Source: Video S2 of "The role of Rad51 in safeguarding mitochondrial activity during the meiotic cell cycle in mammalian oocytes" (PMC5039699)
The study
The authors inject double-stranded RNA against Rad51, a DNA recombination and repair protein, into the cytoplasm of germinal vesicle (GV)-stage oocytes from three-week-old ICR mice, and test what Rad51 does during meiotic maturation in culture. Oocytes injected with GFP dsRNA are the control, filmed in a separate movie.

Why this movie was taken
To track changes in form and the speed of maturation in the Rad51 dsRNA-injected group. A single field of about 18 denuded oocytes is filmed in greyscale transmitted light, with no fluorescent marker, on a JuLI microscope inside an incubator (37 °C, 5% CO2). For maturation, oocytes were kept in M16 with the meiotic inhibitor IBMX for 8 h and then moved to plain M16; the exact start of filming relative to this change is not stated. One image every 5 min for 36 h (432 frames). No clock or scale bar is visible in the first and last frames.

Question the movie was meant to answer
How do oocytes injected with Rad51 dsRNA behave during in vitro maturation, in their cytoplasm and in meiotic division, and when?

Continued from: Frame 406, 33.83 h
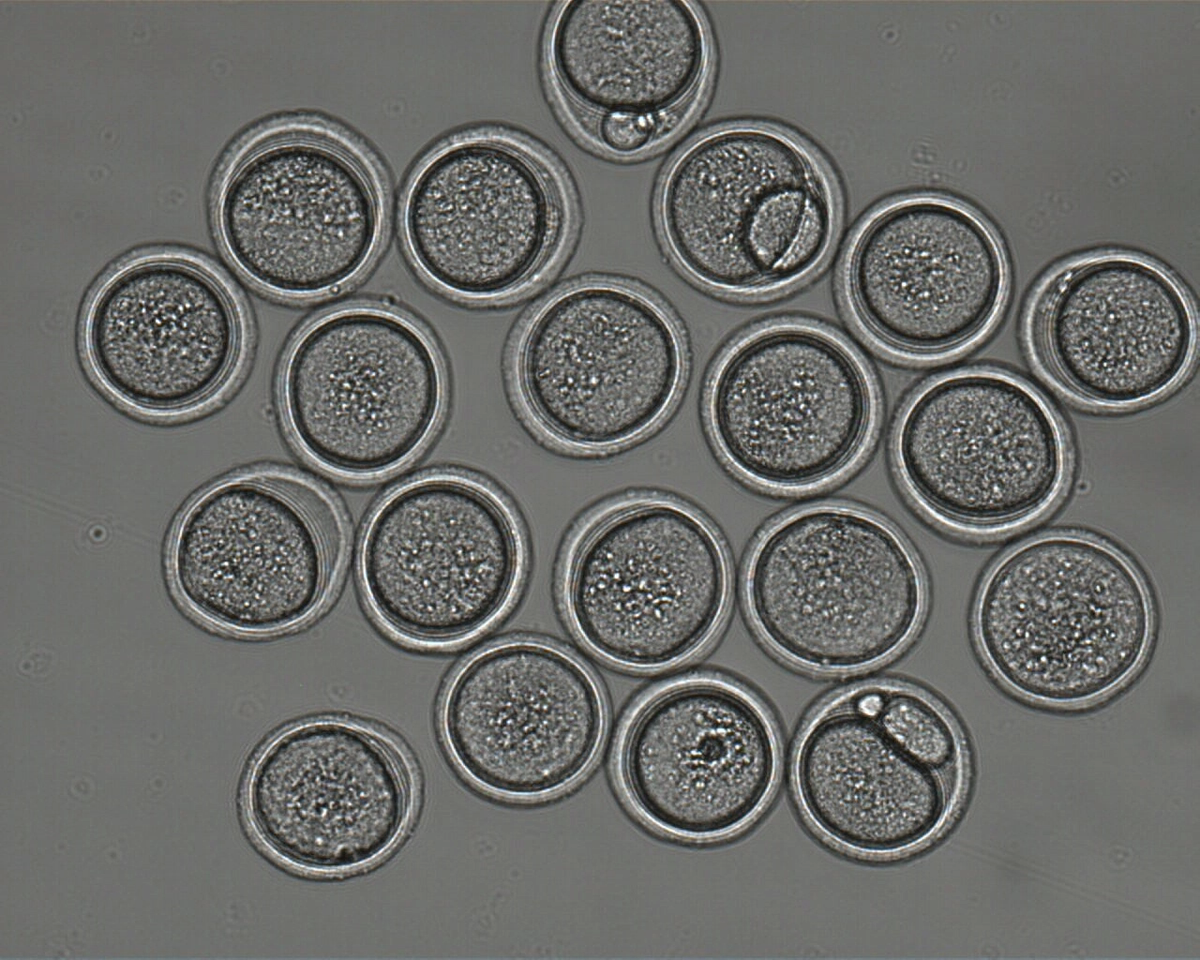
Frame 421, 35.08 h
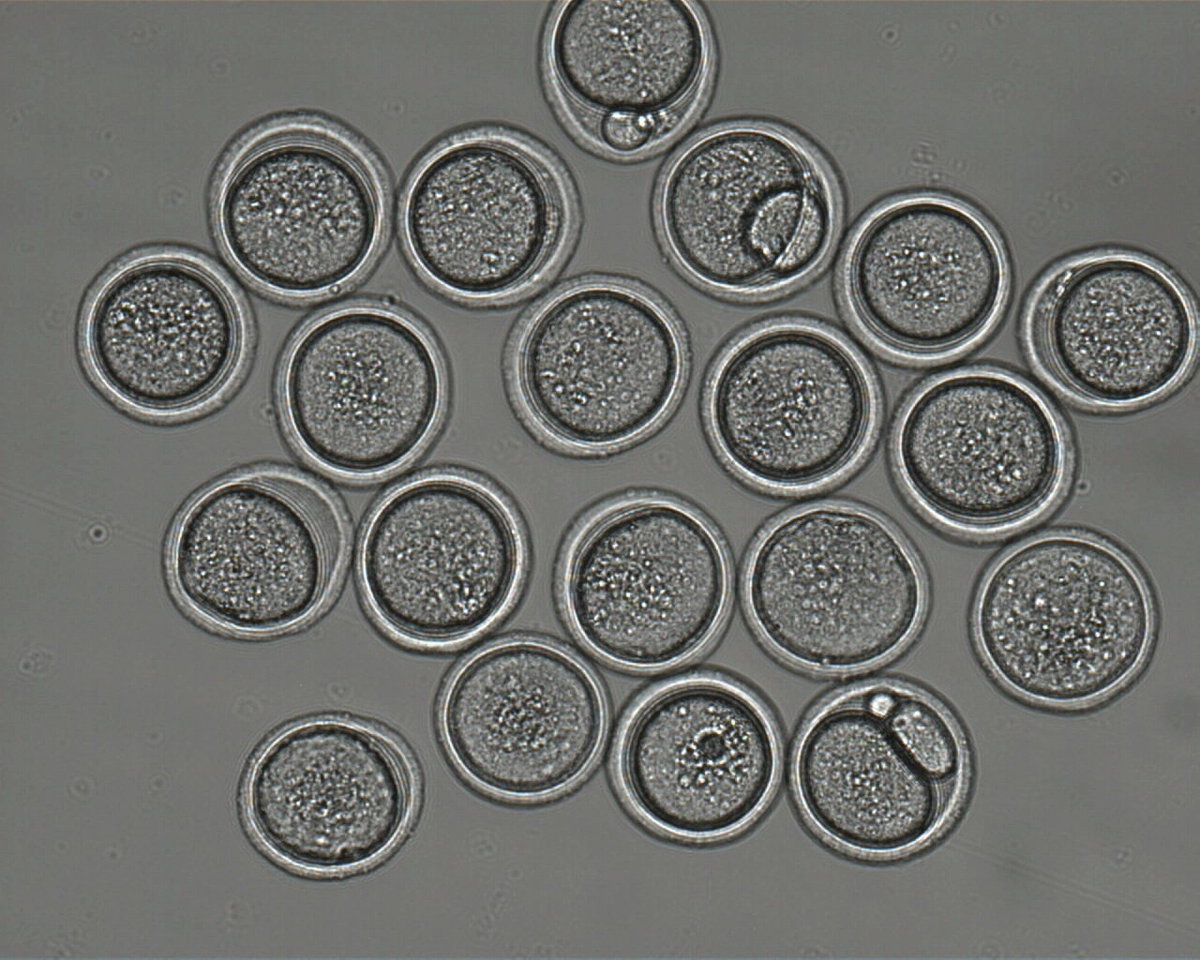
The oocytes remain active inside but make no further progress through meiosis, about 34 h after GV breakdown. Organelles keep rearranging beneath mostly smooth cortices: in the oocyte below centre, a coarse central cluster shifts to one side and loosens by 34.9–35.1 h, while the central oocyte gains coarser, vesicle-like bodies on one side. Residual actin-driven stirring, or the altered cytoplasm of prolonged culture, could produce this.

The oocyte that abandoned its late division again has granules beneath its upper cortex, and that edge becomes slightly creased and uneven by 34.91 h. This may be weak residual contractility, but no bulge or furrow forms.

In the middle lowest-row oocyte, the clump spreads back around the ring. The ring's nearly stationary position still favours a vacuole over a migrating spindle. The two oversized pieces stay distinct beside their oocytes, but the upper-row one loses its smooth margin: from about 34.1 h its inner edge becomes ragged with a bright bleb, probably early degeneration or weak contraction of the piece. Most others still show no polar body; arrest, failed cytokinesis and lost products cannot be separated without chromosome labelling.

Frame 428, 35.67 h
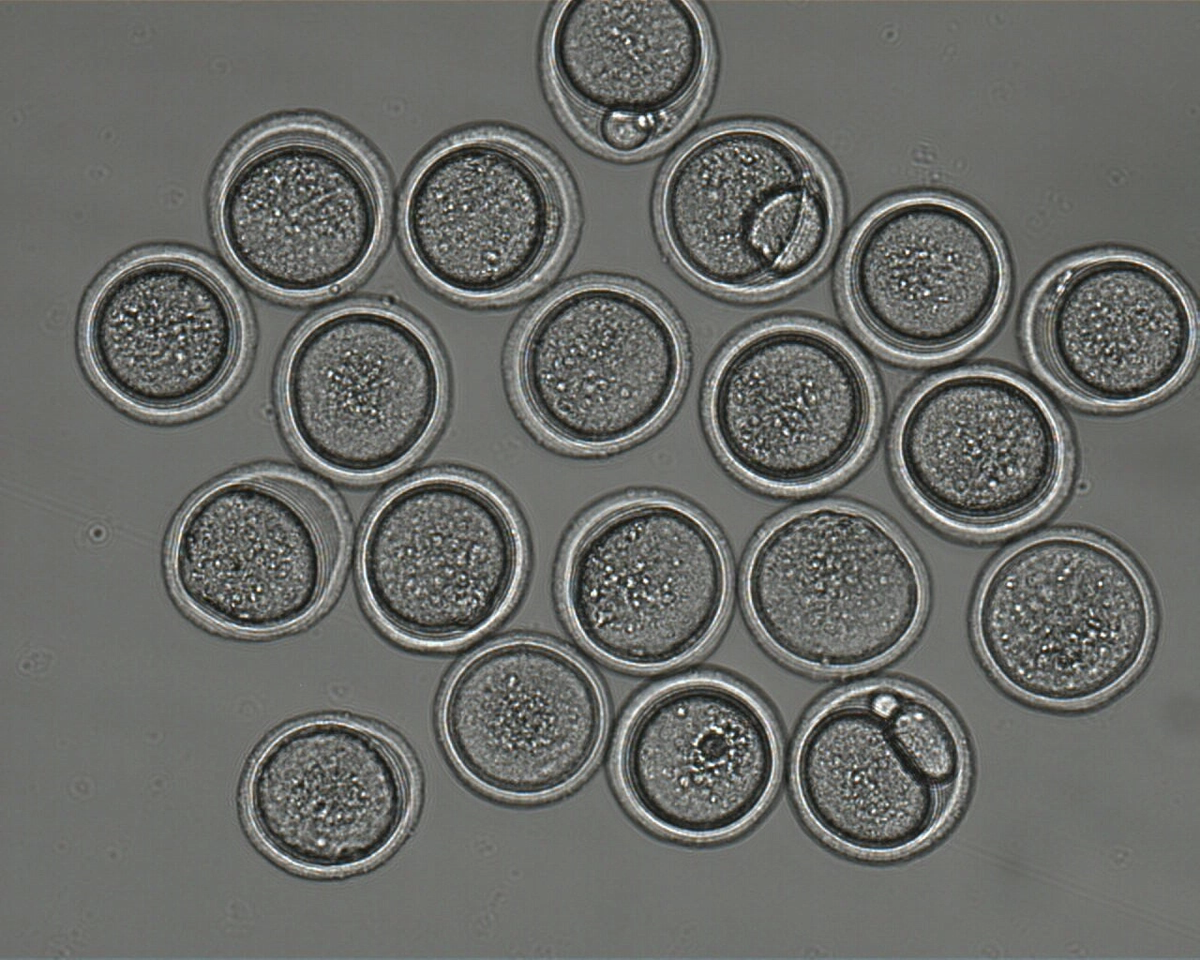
The oocytes make no visible meiotic progress, and their remaining activity is mostly internal. In the oocyte below centre, coarse organelles drift outward until some lie against the left cortex by 35.58–35.67 h, while the opposite side stays finely grained. That margin neither bulges nor furrows, so actin-driven transport or slow clustering is more likely than a spindle starting division, though the spindle cannot be seen.

The oocyte that abandoned its late division keeps a shallow crease at its upper cortex, clearest around 35.16–35.25 h and softer afterwards. Its granules still lie beneath, but the edge does not rise, which supports weak residual contractility rather than renewed cytokinesis. In the middle lowest-row oocyte, organelles rearrange around an essentially stationary ring, again favouring a vacuole.

The two oversized pieces persist, the upper-row one with its ragged edge. About 34 h after GV breakdown, most oocytes show no clear polar body, whereas 23 of 25 oocytes in the GFP dsRNA control extruded one by about 12 h, if its frames are also five minutes apart. That contrast supports an effect of the Rad51 dsRNA treatment, within the limits of one field each.

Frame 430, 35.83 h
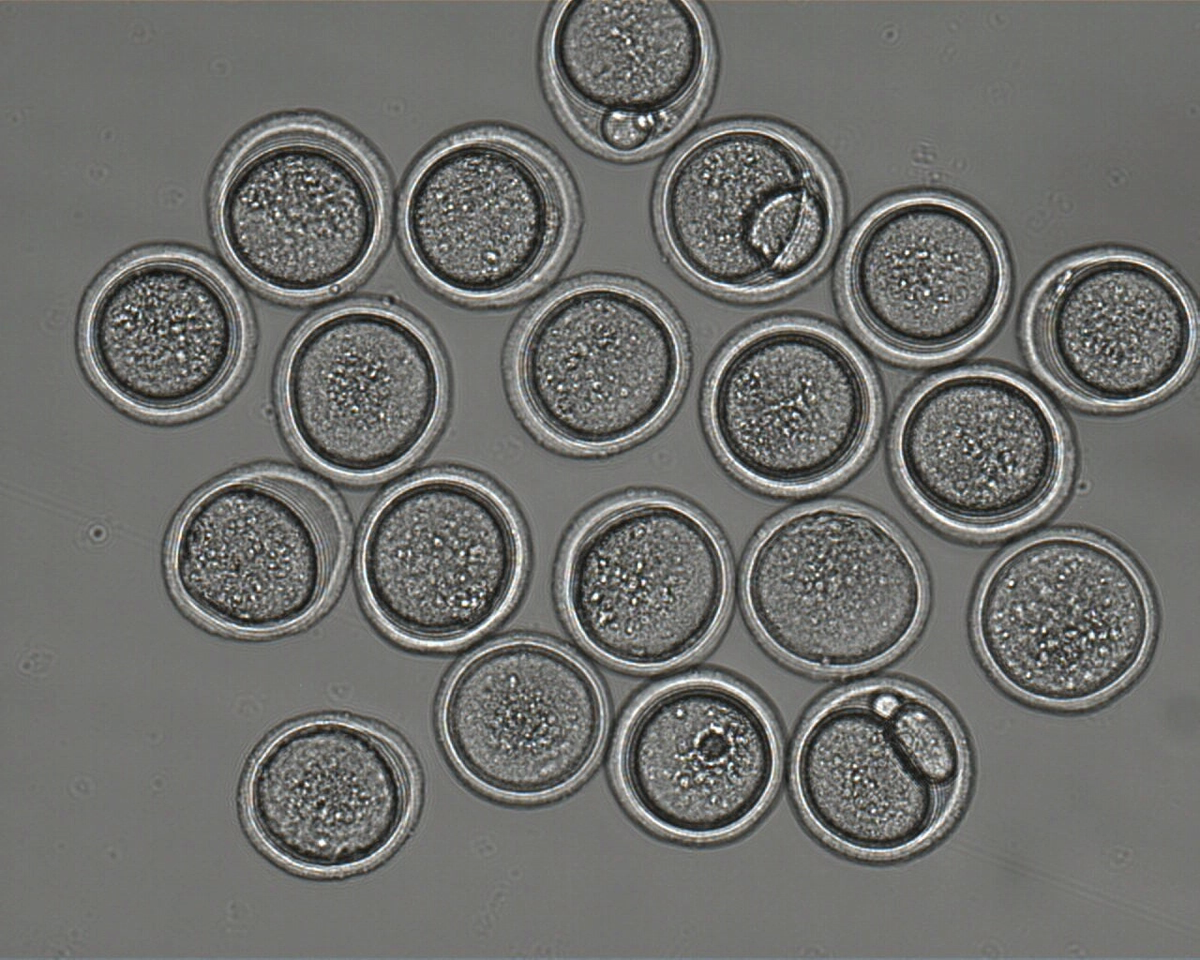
The oocytes do not visibly advance in these ten minutes: none bulges, furrows or extrudes a new body, and their activity is limited to small organelle rearrangements. In the oocyte below centre, coarse organelles stay on the left side and loosen slightly, while the cortex beside them remains smooth. This again fits slow, probably actin-driven stirring better than a spindle starting division. The oocyte that abandoned its late division keeps its uneven upper cortex but does not raise a bulge, and the middle lowest-row oocyte keeps its stationary ring, still most simply a vacuole.

The two oversized pieces and the topmost oocyte's small rounded body and fragments persist. These oocytes are therefore structurally intact near the end, with lasting products of abnormal-looking cortical events in a few and no clear polar body in most. The latter may be arrested, have failed cytokinesis, or have lost or hidden polar bodies; chromosome labelling would separate these outcomes.

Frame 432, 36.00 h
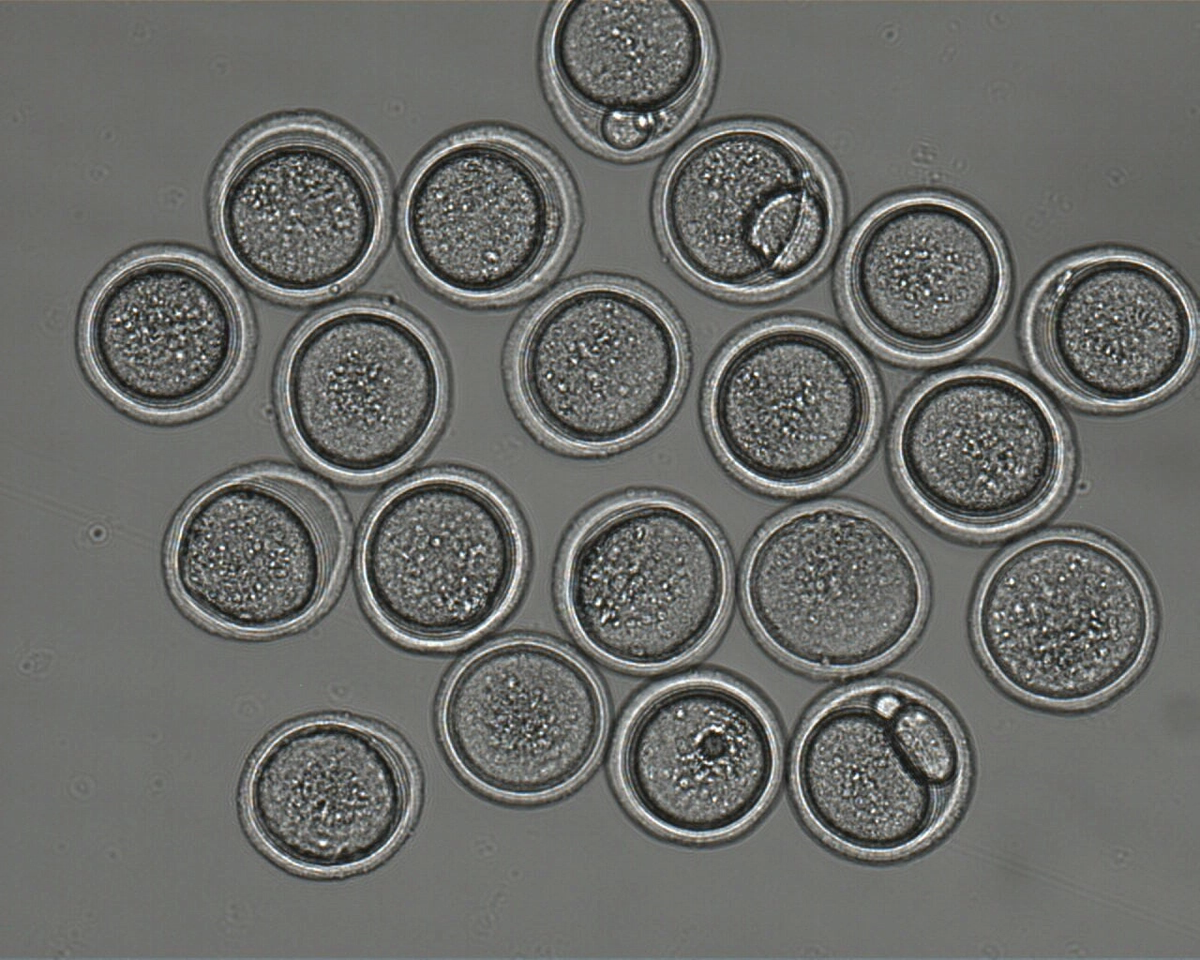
The oocytes make no visible meiotic progress in the last ten minutes; only their organelles keep shifting. In the oocyte just right of centre, the coarse central granules loosen and spread by 36.00 h, as slow cytoplasmic stirring would produce, while its cortex stays round. The oocyte below centre keeps its organelles on the left, and the middle lowest-row oocyte keeps its ring in place. The oocyte that abandoned its late division still has an uneven upper cortex but raises no bulge.

Over 36 h, these Rad51 dsRNA-injected oocytes apparently entered meiosis on time, yet 14 of 20 then showed late, brief contractions. Seven of these formed a bounded body at some point, but only three still carry one: two oversized pieces and the topmost oocyte's small body with fragments. The left-hand upper-row oocyte's piece vanished between two frames, so the pale, faintly structured gap beside some left-hand oocytes might also hold lysed polar bodies, and missing products do not prove failed division. The oocytes' intact outlines argue against widespread lysis of the oocytes themselves. The control's 23 polar bodies from 25 oocytes make a Rad51 dsRNA effect likely, but not its mechanism.

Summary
A mouse oocyte leaves prophase I when CDK1–cyclin B breaks down its germinal vesicle (GV). A spindle then moves to the cortex, where actomyosin pinches off a small first polar body. Spindles and chromosomes are unlabelled here, so nuclear loss, cortical shape and granule movement are the only evidence.

Nucleoli visible at 0 h fade by about 0.67 h, suggesting nearly synchronous GV breakdown. The oocytes then stay mostly quiet, with granules and granule movement concentrated centrally. Between about 9.6 and 17 h, 14 of 20 fold, bleb and recover within an hour or two (median onset near 13.0 h), probably through cortical contraction at anaphase. Seven form a bounded body at some point; several vanish, one between two frames at 29.15 h, and three remain at 36 h (two oversized, one small among fragments). Seven recover with no lasting product, and six never contract. One oocyte makes a second, abortive attempt at 23–27 h and another contracts again near 28 h. By 36 h all oocytes are structurally intact.

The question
Rad51 dsRNA-injected oocytes resume meiosis promptly (0–0.67 h), at the same stage as the GFP dsRNA control, but then divide late and badly. In the control, 23 of 25 oocytes extrude one compact polar body with a mostly smooth cortex, starting at about 6.9–11.1 h (median 8.6 h) if its frames are also five minutes apart. Here the episodes start some four hours later, often spread blebs over the whole surface, and rarely leave a lasting product (17.71–36.00 h). Central clustering of granules occurs in both groups, so it does not separate them by my measure.

The treatment therefore probably delays and disturbs meiosis I cytokinesis. With one field per group, batch and injection differences remain possible. Some control polar bodies also disappear, so hidden or lysed polar bodies, arrest and failed cytokinesis cannot be fully separated. Knockdown, mitochondria and DNA damage are not visible. In other work, breaking the DNA of fully grown mouse oocytes cut polar body extrusion from about 80% to 7% (PMC3425511), which makes unrepaired breaks one candidate cause.

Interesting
The cortex recovers after violent blebbing, as between 15.45 and 16.96 h. Contractility may be activated without being confined to one furrow. The recovery is clear and the control lacks comparable whole-surface blebbing; the cause is uncertain. Imaging myosin II, F-actin and chromosomes together in both groups would test this.

Two oocytes retain pieces longer than control polar bodies. A spindle dividing too far from the cortex could produce these, but fragmentation without chromosomes is possible. I am fairly sure the pieces persist and unsure they are polar bodies. DNA and tubulin labelling would decide.

The lower far-right oocyte's ring arises from a bulge at 15.1–15.6 h, survives the blebbing, reaches the edge in profile at 19.5–21.1 h and fades by 25.98 h, as a polar body carried round by rotation would. The middle lowest-row oocyte's ring forms later, stays nearly stationary to 36 h and is more likely a vacuole. I am moderately confident of the contrast; live tubulin, DNA and membrane dyes would test it.

